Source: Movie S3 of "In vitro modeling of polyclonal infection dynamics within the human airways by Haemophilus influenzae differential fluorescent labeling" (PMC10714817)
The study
The authors build plasmids that label Haemophilus influenzae strains with different reporters, and use them to study strains growing together in biofilms or infecting cultured human airway epithelial cells together.

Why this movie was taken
It is a co-infection experiment in which living A549 human alveolar epithelial cells receive two strains mixed 1:1, at about 30 bacteria per cell in total. White is LysoTracker Deep Red, loaded into the A549 cells to mark acidic compartments. Green is strain 86-028NP expressing GFP; red is strain R2866 expressing mCherry. Left: wide field with a red box; right: the boxed area enlarged. Confocal 2D images (20x objective, 37°C, 5% CO2) were taken every 30 s; imaging began about 10 min after bacteria were added and was planned for about 1 h. No clock is visible in the first and last frames. Left scale bar 20 µm; the right bar is unlabelled, probably also 20 µm.

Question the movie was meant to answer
How does the position of each strain relative to the cells' acidic compartments change over time, and do the two strains differ?

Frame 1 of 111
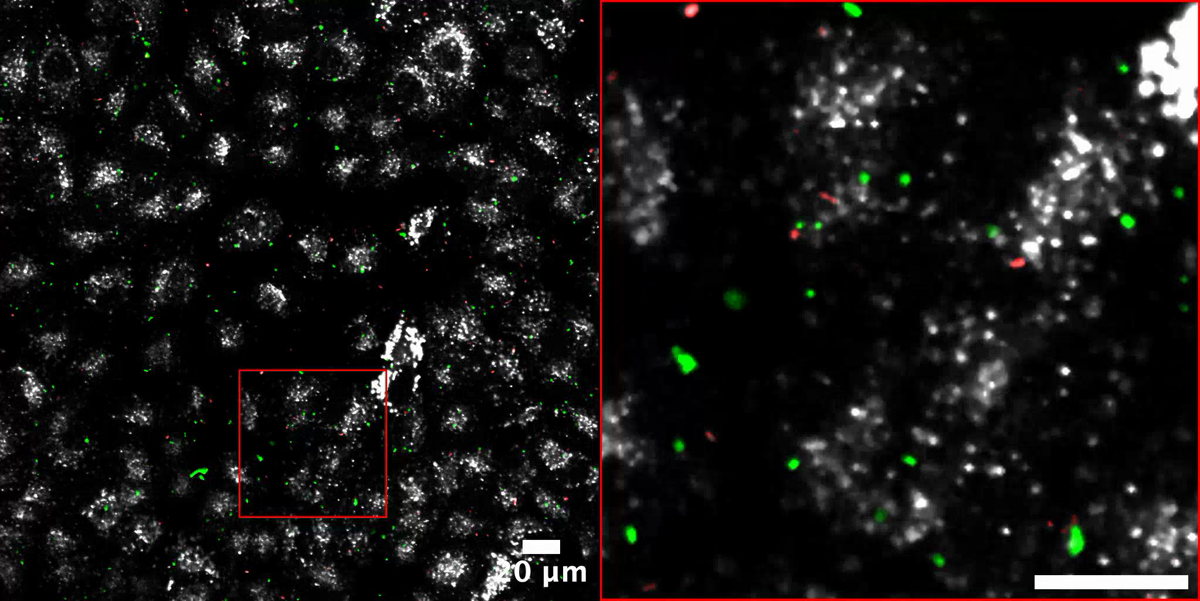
The A549 monolayer is meeting the bacteria at an early stage, about 10 min after they were added, with most bacteria still scattered rather than gathered on acidic compartments. LysoTracker is a weak base that is protonated and trapped in acidic lumens, so it marks late endosomes, lysosomes and, in these type II-like cells, probably lamellar bodies. These organelles crowd around the unlabelled nuclei, with others dispersed outward; a few cells hold large, intensely loaded compartments, perhaps from stress or simple cell-to-cell variation.

H. influenzae lacks flagella, so it reaches cells by settling and diffusion, then sticks through surface adhesins. In other work, nontypeable strains enter A549 cells by endocytosis and occupy acidified late-endosome-like vacuoles. The experiment asks whether 86-028NP (GFP) and R2866 (mCherry) approach these compartments alike.

In the enlarged region, 86-028NP is more evident than R2866, mostly as single short cells or small clumps. One R2866 rod abuts an acidic cluster, and a dim 86-028NP cell lies beside a LysoTracker-positive spot. Neither contact proves uptake: plasma membranes are unmarked, and a bacterium on the surface can overlap an organelle in a single 2D image. GFP also dims in acid more than mCherry, which could bias the strain comparison.

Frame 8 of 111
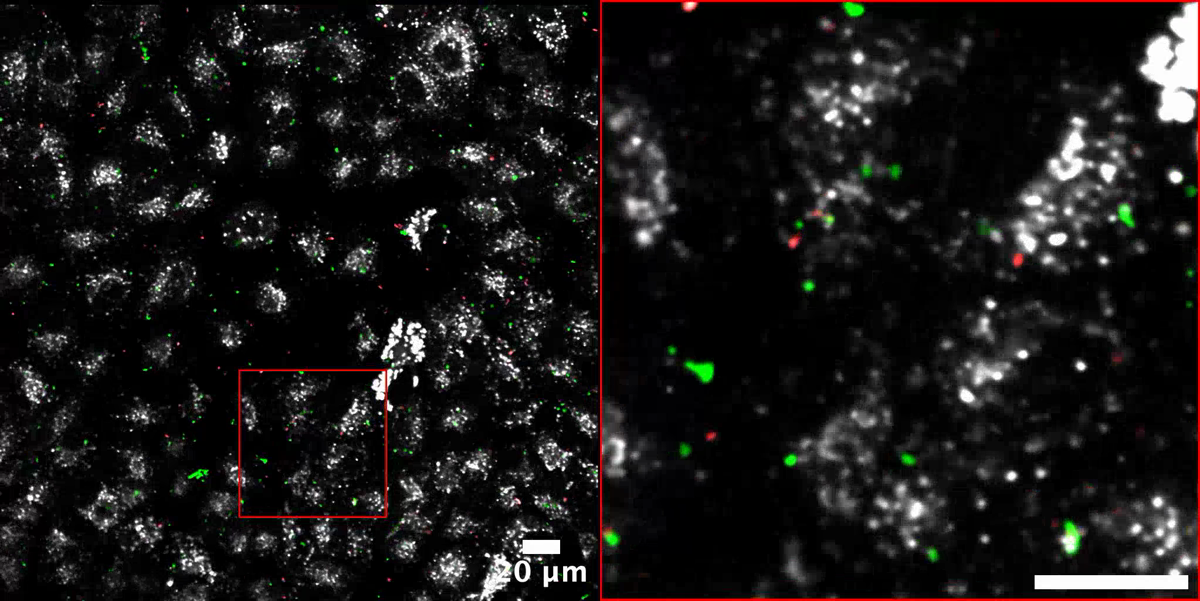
The bacteria that stay in view mostly behave as if attached to the monolayer, while the A549 acidic organelles move around them. Over about 3.5 min many bacteria shift by only a few µm, whereas a few of each strain appear for a single frame, as expected of unattached cells drifting through the focal plane. The R2866 rod stays beside its acidic cluster but turns from lying flat to more upright, suggesting a tether that still lets it pivot. The LysoTracker-positive organelles around it regroup within 30 s steps, probably through microtubule motors.

The clearest new contact involves 86-028NP: its clump at the lower edge of the enlarged area now overlaps LysoTracker signal intermittently, strongly in this frame. An acidic vesicle could be docking at a newly internalised clump or simply passing beneath it, so uptake remains unproven. Near the upper cell, R2866 and 86-028NP sometimes overlap, so both strains can occupy the same site. No strain difference is yet evident.

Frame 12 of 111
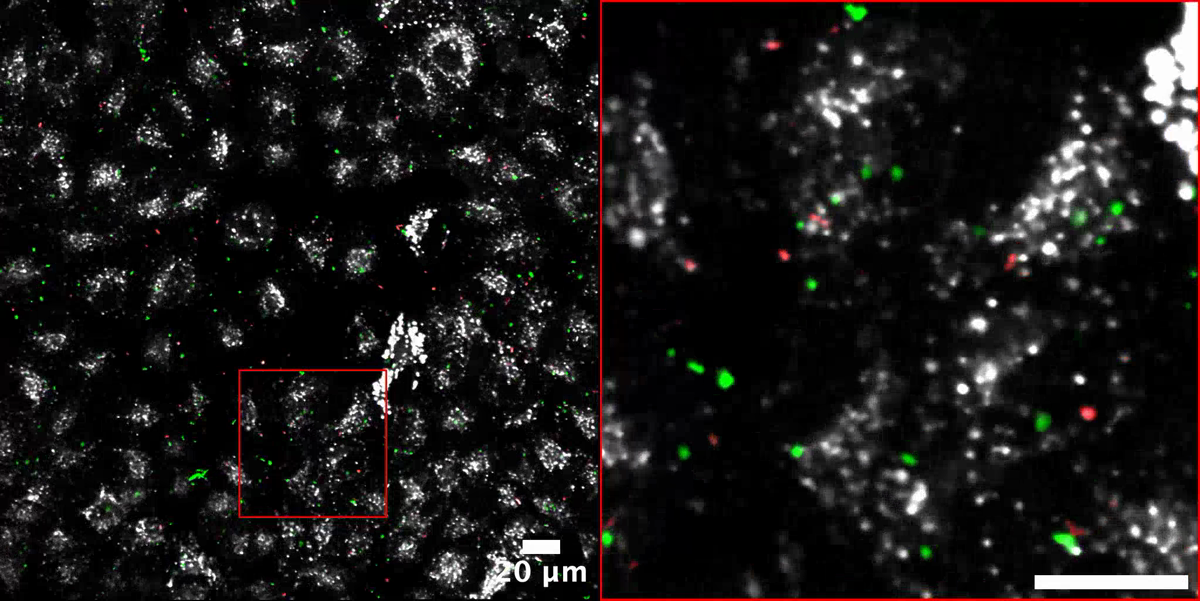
Both strains are still mainly touching the A549 cells and sampling their surface, and no bacterium settles stably in an acidic compartment over these 2 min. The R2866 rod keeps its place beside the acidic cluster but pivots back from upright to lying flatter, and it briefly overlaps a LysoTracker spot before the two separate again. The organelles regroup between frames, so this is more likely a vesicle passing nearby than fusion with a bacterial vacuole.

On the same cell, the 86-028NP clump resolves into two bodies that move apart. They are probably loosely joined cells rearranging, since 2 min is too short for growth to explain it. A dim, blurred 86-028NP cell over the acidic cluster appears only now, so it may be out of focus rather than acid-quenched.

The lower 86-028NP clump has lost its strong LysoTracker overlap, which weakens the docking idea. R2866 overlaps it, then lies alongside, making another mixed-strain contact. Other R2866 cells come into view, consistent with continuing arrival from the medium.

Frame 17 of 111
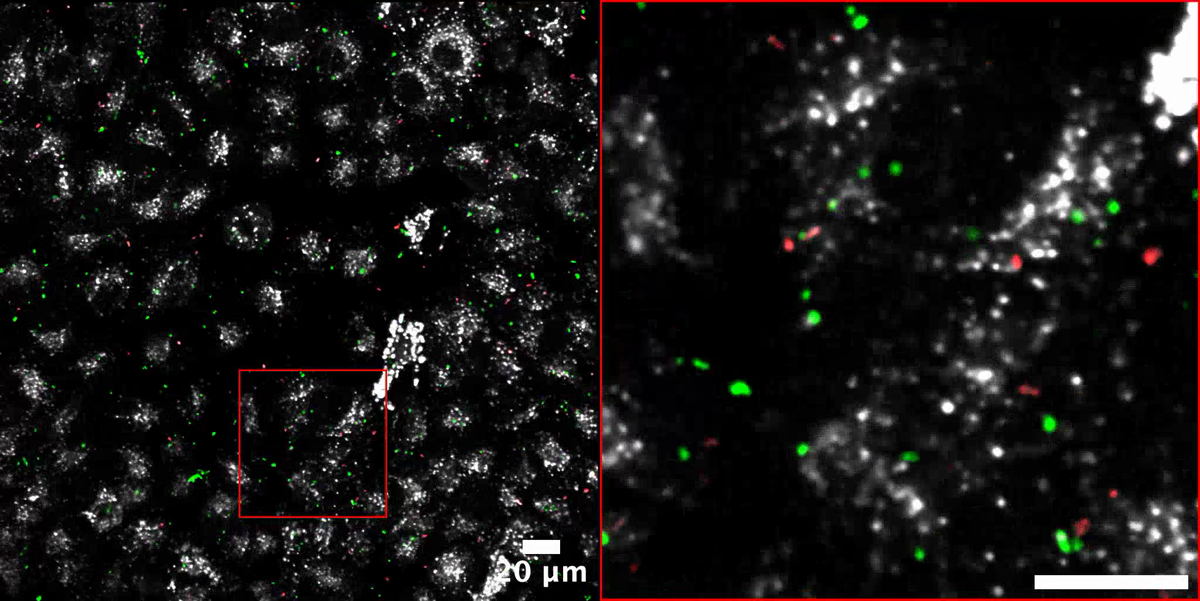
R2866 is now joining the cell that already carries the tethered rod. One R2866 body appears beside this cell about 1 min into the interval and stays within a few µm through the last four frames, so it has probably attached. Another nearby lasts only one frame, as a drifting bacterium would.

The tethered rod again meets an acidic organelle: a LysoTracker spot lies next to it, overlaps it for one frame, then separates as the cell's organelles shift into short rows, perhaps along microtubules. A stable acidified vacuole should keep the signal on the bacterium, so this is still more likely a passing vesicle than fusion.

The blurred 86-028NP cell over the same cluster holds its place and its GFP becomes clearer, which weakens acid quenching as the cause of its dimness. The lower 86-028NP clump rearranges into two lobes beside R2866, after another brief LysoTracker overlap. Both strains therefore persist near acidic compartments, without clear entry or a strain difference.

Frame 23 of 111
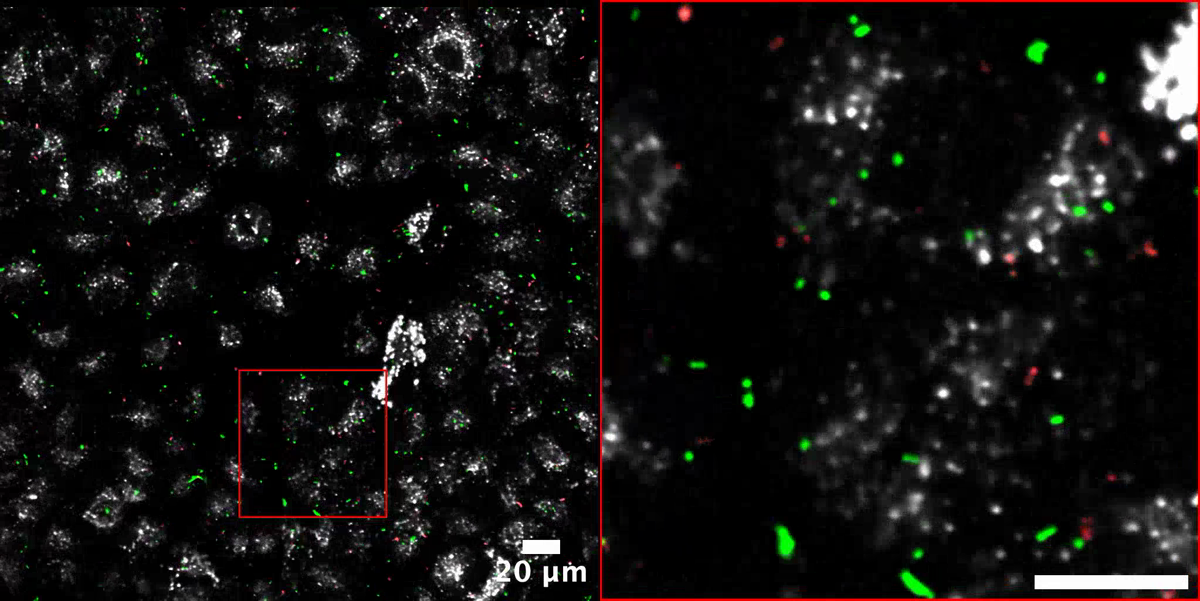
The monolayer is now receiving 86-028NP partly as aggregates. One appears near the upper cells and stays in place, another lodges at the lower edge of the enlarged area, and a third moves more than 10 µm through the organelle-poor gap in about 1.5 min, probably carried or rolling without firm attachment. They appear within single 30 s steps, far too fast for division, so these cells probably stuck together beforehand. Such clumps could deliver many bacteria to one place.

The R2866 cells that joined earlier stay nearby, supporting attachment. The tethered rod pivots, then overlaps LysoTracker signal in the last two frames, longer than its previous brief contacts but still too short to show a stable acidic vacuole. The blurred 86-028NP cell is now clearer even while touching an acidic spot, further weakening acid quenching.

Organelles and some R2866 cells look fainter; focus drift or bleaching could explain this without acidity loss.

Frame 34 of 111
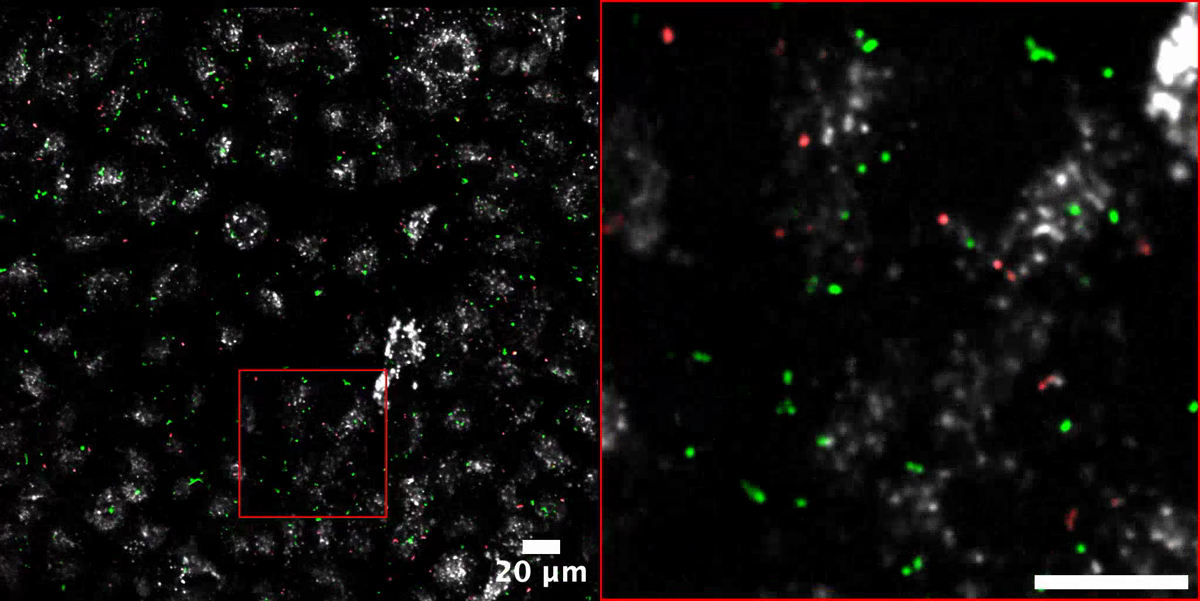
The A549 acidic organelles keep moving past attached bacteria of both strains, and most contacts still break. The LysoTracker overlap on the tethered R2866 rod fades within about 2–3 min: the rod and its R2866 neighbour stay at the cell's edge while acidic vesicles shift inward, so that longer contact was probably vesicle traffic too.

The stronger candidate is another R2866 rod, on the cell below. A LysoTracker spot stays beside it all interval, and the gap shrinks from about 3 µm to contact at one pole. Because the spot was there first, this looks like an existing organelle approaching, not a vacuole acidifying around the bacterium; docking or vertical overlap could both explain it.

The 86-028NP cell over the acidic cluster stays bright, consistent with surface attachment. The aggregate at the lower edge was not firmly lodged, as it leaves view, while the upper one holds. R2866 continues arriving near both upper cells.

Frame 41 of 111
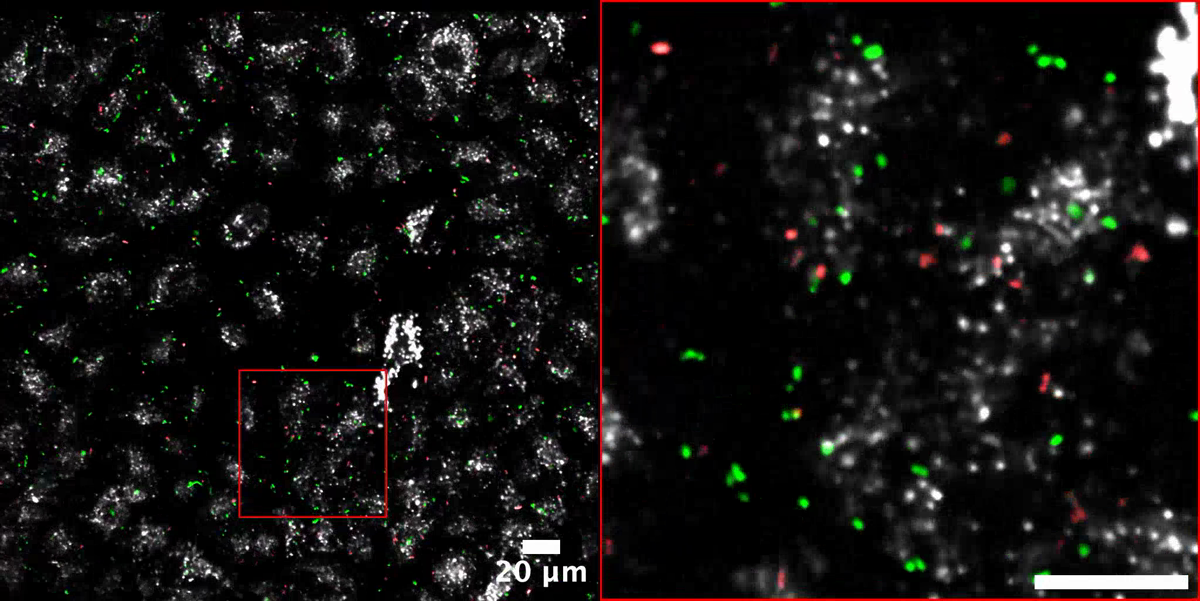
The A549 acidic organelles now reach both strains, and 86-028NP gains its most persistent contact so far. On the lower cell, one attached 86-028NP cell carries overlapping LysoTracker signal for about the last 2 min, while its GFP stays bright. An organelle docked beneath it, or an early vacuole, would fit, but uptake remains unproven. A dim 86-028NP cell beside the upper cell gains LysoTracker overlap in the last two frames while its GFP brightens, the opposite of acid quenching.

The R2866 rod on the lower cell keeps its acidic spot, which shifts around it and ends slightly apart, more like a loose association than fusion. Meanwhile a large, bright R2866 body drifts through at the edge of the enlarged region, moving about 6 µm in 30 s, yet it also shows LysoTracker-channel signal while clear of any organelle. An unattached body cannot be in a host vacuole, so very bright mCherry probably bleeds into that channel and can imitate acid overlap.

More R2866 also gathers near 86-028NP on the upper-left cell. Small acidic organelles appear sharper across the monolayer, probably from a focus change; their recovery makes bleaching or acidity loss less likely explanations for the earlier dimming. Neither strain clearly leads.

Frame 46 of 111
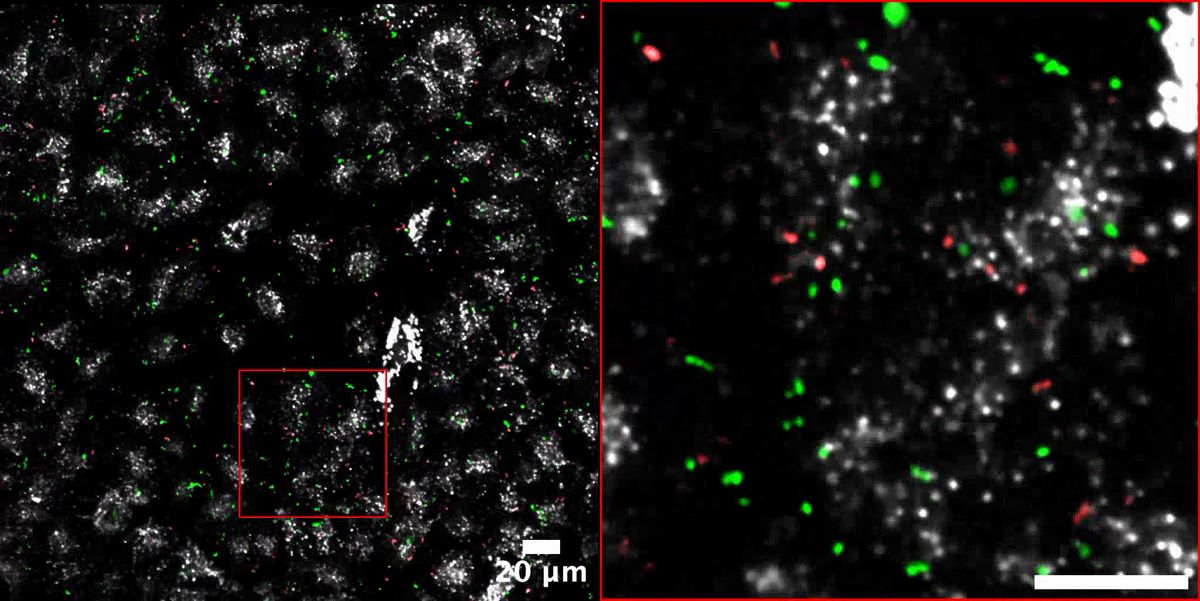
The A549 acidic organelles keep exchanging contacts with both strains, but one pairing now looks less like chance. The 86-028NP cell below the upper cell's acidic cluster carries LysoTracker signal through nearly all of these 2.5 min, and the two shift about 2 µm and back together while neighbouring bacteria barely move. A bacterium in an acidic vacuole, or one linked to an organelle, would behave this way. Its GFP stays visible, so strong acid quenching is not evident.

Two earlier candidates weaken. The R2866 rod on the lower cell pivots flat while its acidic spot stays almost where it was, about 2-3 µm away and as bright as before, so the rod has swung off a persistent organelle rather than losing an acidic compartment. The lower-cell 86-028NP loses most of its overlap, suggesting a temporary contact. The tethered R2866 rod is briefly engulfed in LysoTracker signal midway, then clears again. Another R2866 cell, on the upper-left cell, gains overlap only at the end.

An 86-028NP aggregate also moves several µm into the region, probably still loosely attached. One persistent pairing cannot establish a strain difference.

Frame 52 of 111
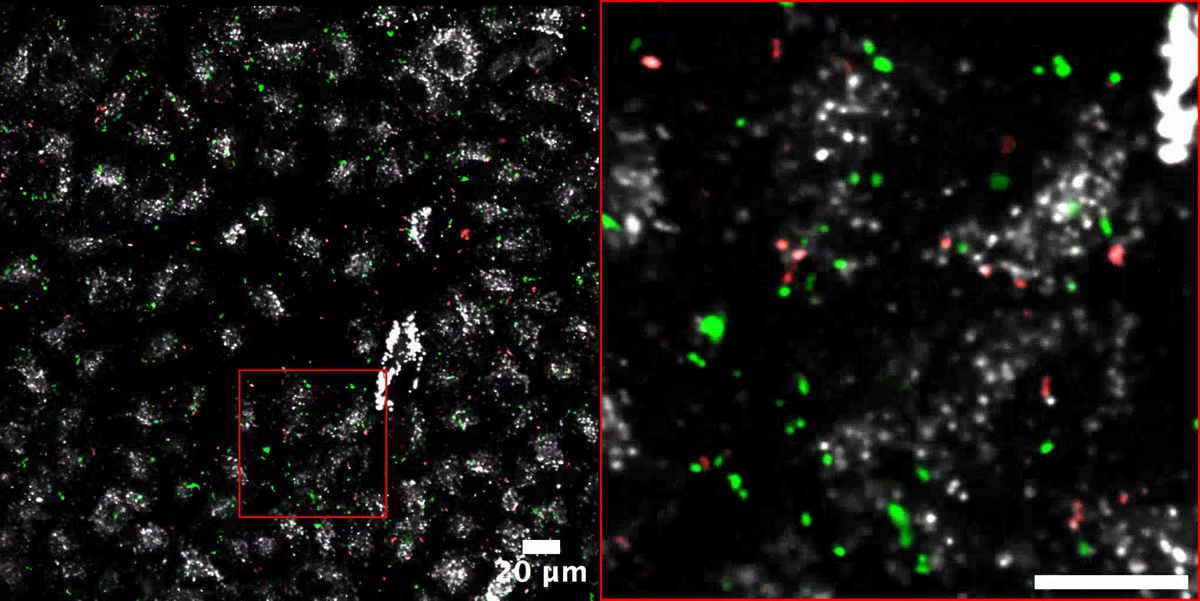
Medium is still delivering 86-028NP aggregates to the A549 cells. One clump crosses the upper-left cell's organelles and the gap beyond, travelling about 45 µm in 3 min. Its mostly one-way path suggests drifting or rolling without firm attachment, and slower last steps may mean increasing drag or contact. Another comes into focus over the lower cell after a dim blur, as a settling clump would.

The acidic organelles again separate the lasting contacts from the passing ones. The 86-028NP cell singled out earlier loses most of its LysoTracker overlap while its GFP remains, weakening the stable-vacuole reading. The lower-cell R2866 rod turns upright within 30 s, bringing one pole up to the acidic spot that had stayed beside it, and remains there. Here the bacterium swings and the organelle holds still, so a rod anchored near a slow organelle fits better than a vesicle being recruited to it; docking of the pole is also possible.

Another R2866 cell, at the upper cell's lower edge, gains overlap over roughly the last 2 min. Entry and a strain difference remain unproven.

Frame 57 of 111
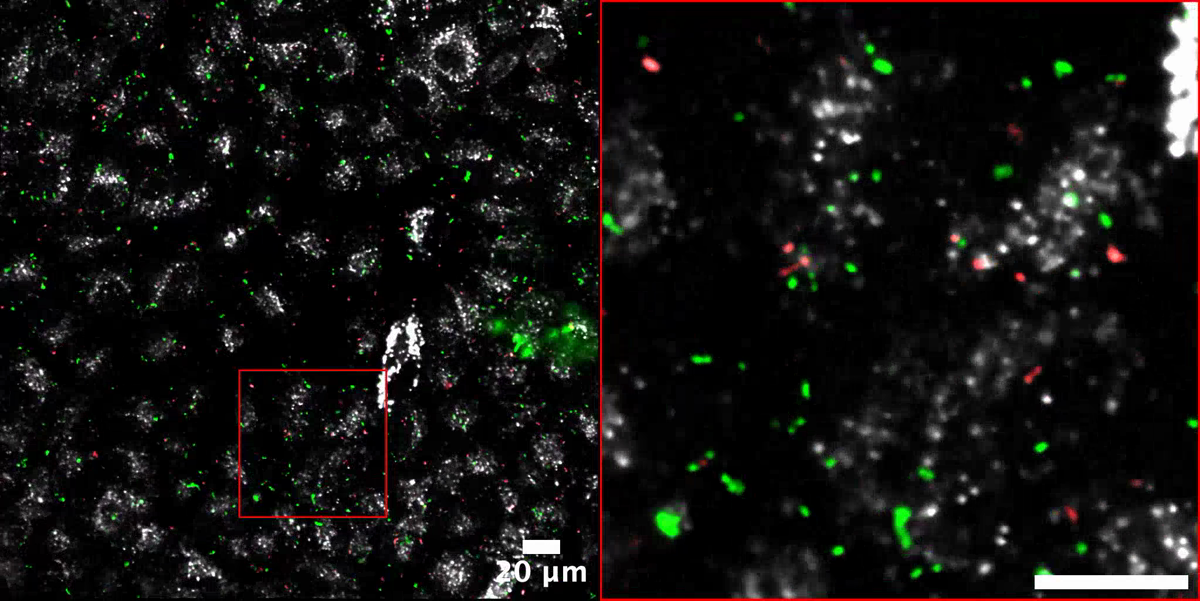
Medium is now carrying 86-028NP past the A549 cells in much larger masses. Near the right-hand edge of the wide field, a cloud about 50 µm across, with dense clumps in a defocused haze, enters late and sweeps roughly 40 µm in the last 30 s: it is floating, not attached. At least one spot with both GFP and mCherry seems to travel with it, so the mass probably includes some R2866. Its arrival within about 1 min points to pre-formed aggregation or shed biofilm-like material, not growth.

The smaller aggregate followed earlier nearly pauses, then blurs as it moves about 10 µm per step before sharpening and slowing again. This suggests brief contact, lifting off and settling back. Only a trace of LysoTracker-channel signal goes with it, fading and returning with its GFP, so this is probably spillover from a bright clump, not acid.

The lower-cell R2866 rod keeps its acidic spot at one pole, then tilts and separates slightly, favouring loose association over a shared vacuole. R2866 at the upper cell's lower edge still contacts bright organelles, and 86-028NP within that cell's acidic cluster also stays overlapped. Neither strain clearly leads.

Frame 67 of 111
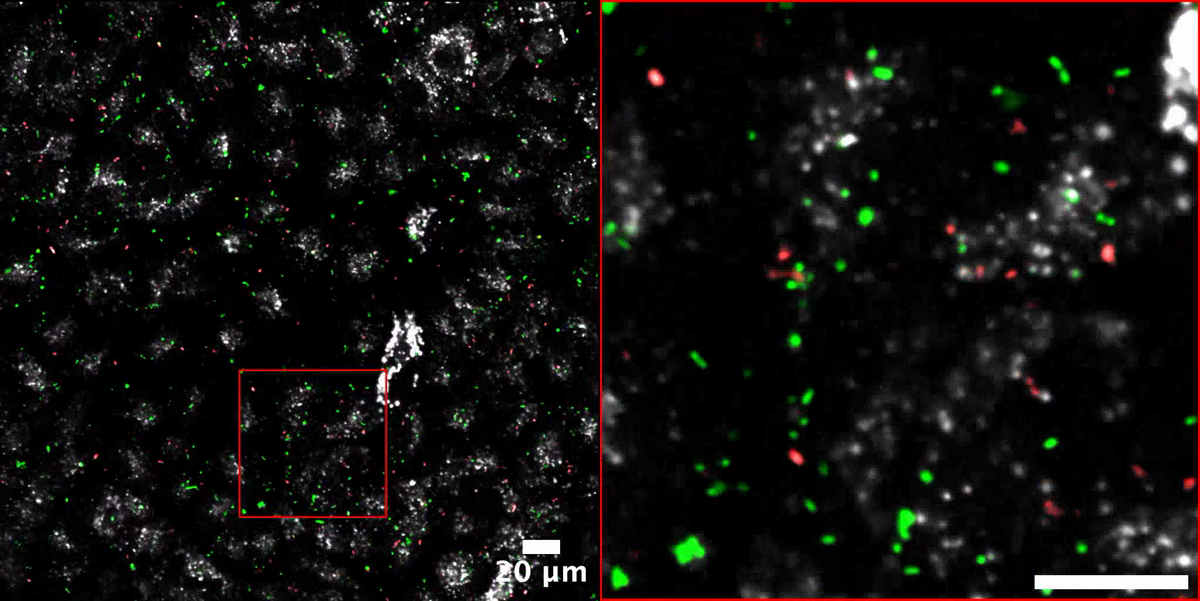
One 86-028NP cell now has the longest steady association with an acidic compartment that I can follow closely. Within the upper cell's organelle cluster it stays overlapped with LysoTracker for most of these 5 min, barely moving while neighbouring organelles regroup. A bacterium in an acidified vacuole would look like this, but so would one on the membrane above this dense cluster, and its GFP persists.

At the same cell's edge, R2866 and 86-028NP sit side by side, share LysoTracker signal midway, then lose it and part slightly. The lower-cell R2866 rod swings between two acidic organelles: it leaves the one that had stayed at its outer pole, overlaps another on the side toward the cell centre, then swings back to lie beside the first. The outer organelle scarcely moves, so the rod's pivoting, not vesicle capture, makes and breaks these contacts.

The floating 86-028NP cloud crosses about 140 µm in 1.5 min and leaves, with no obvious large deposit. A blurred R2866 clump appears briefly, so aggregation is not exclusive to 86-028NP.

The intensely loaded cell's compartments become rounder and more separated, possibly from swelling or redistribution.

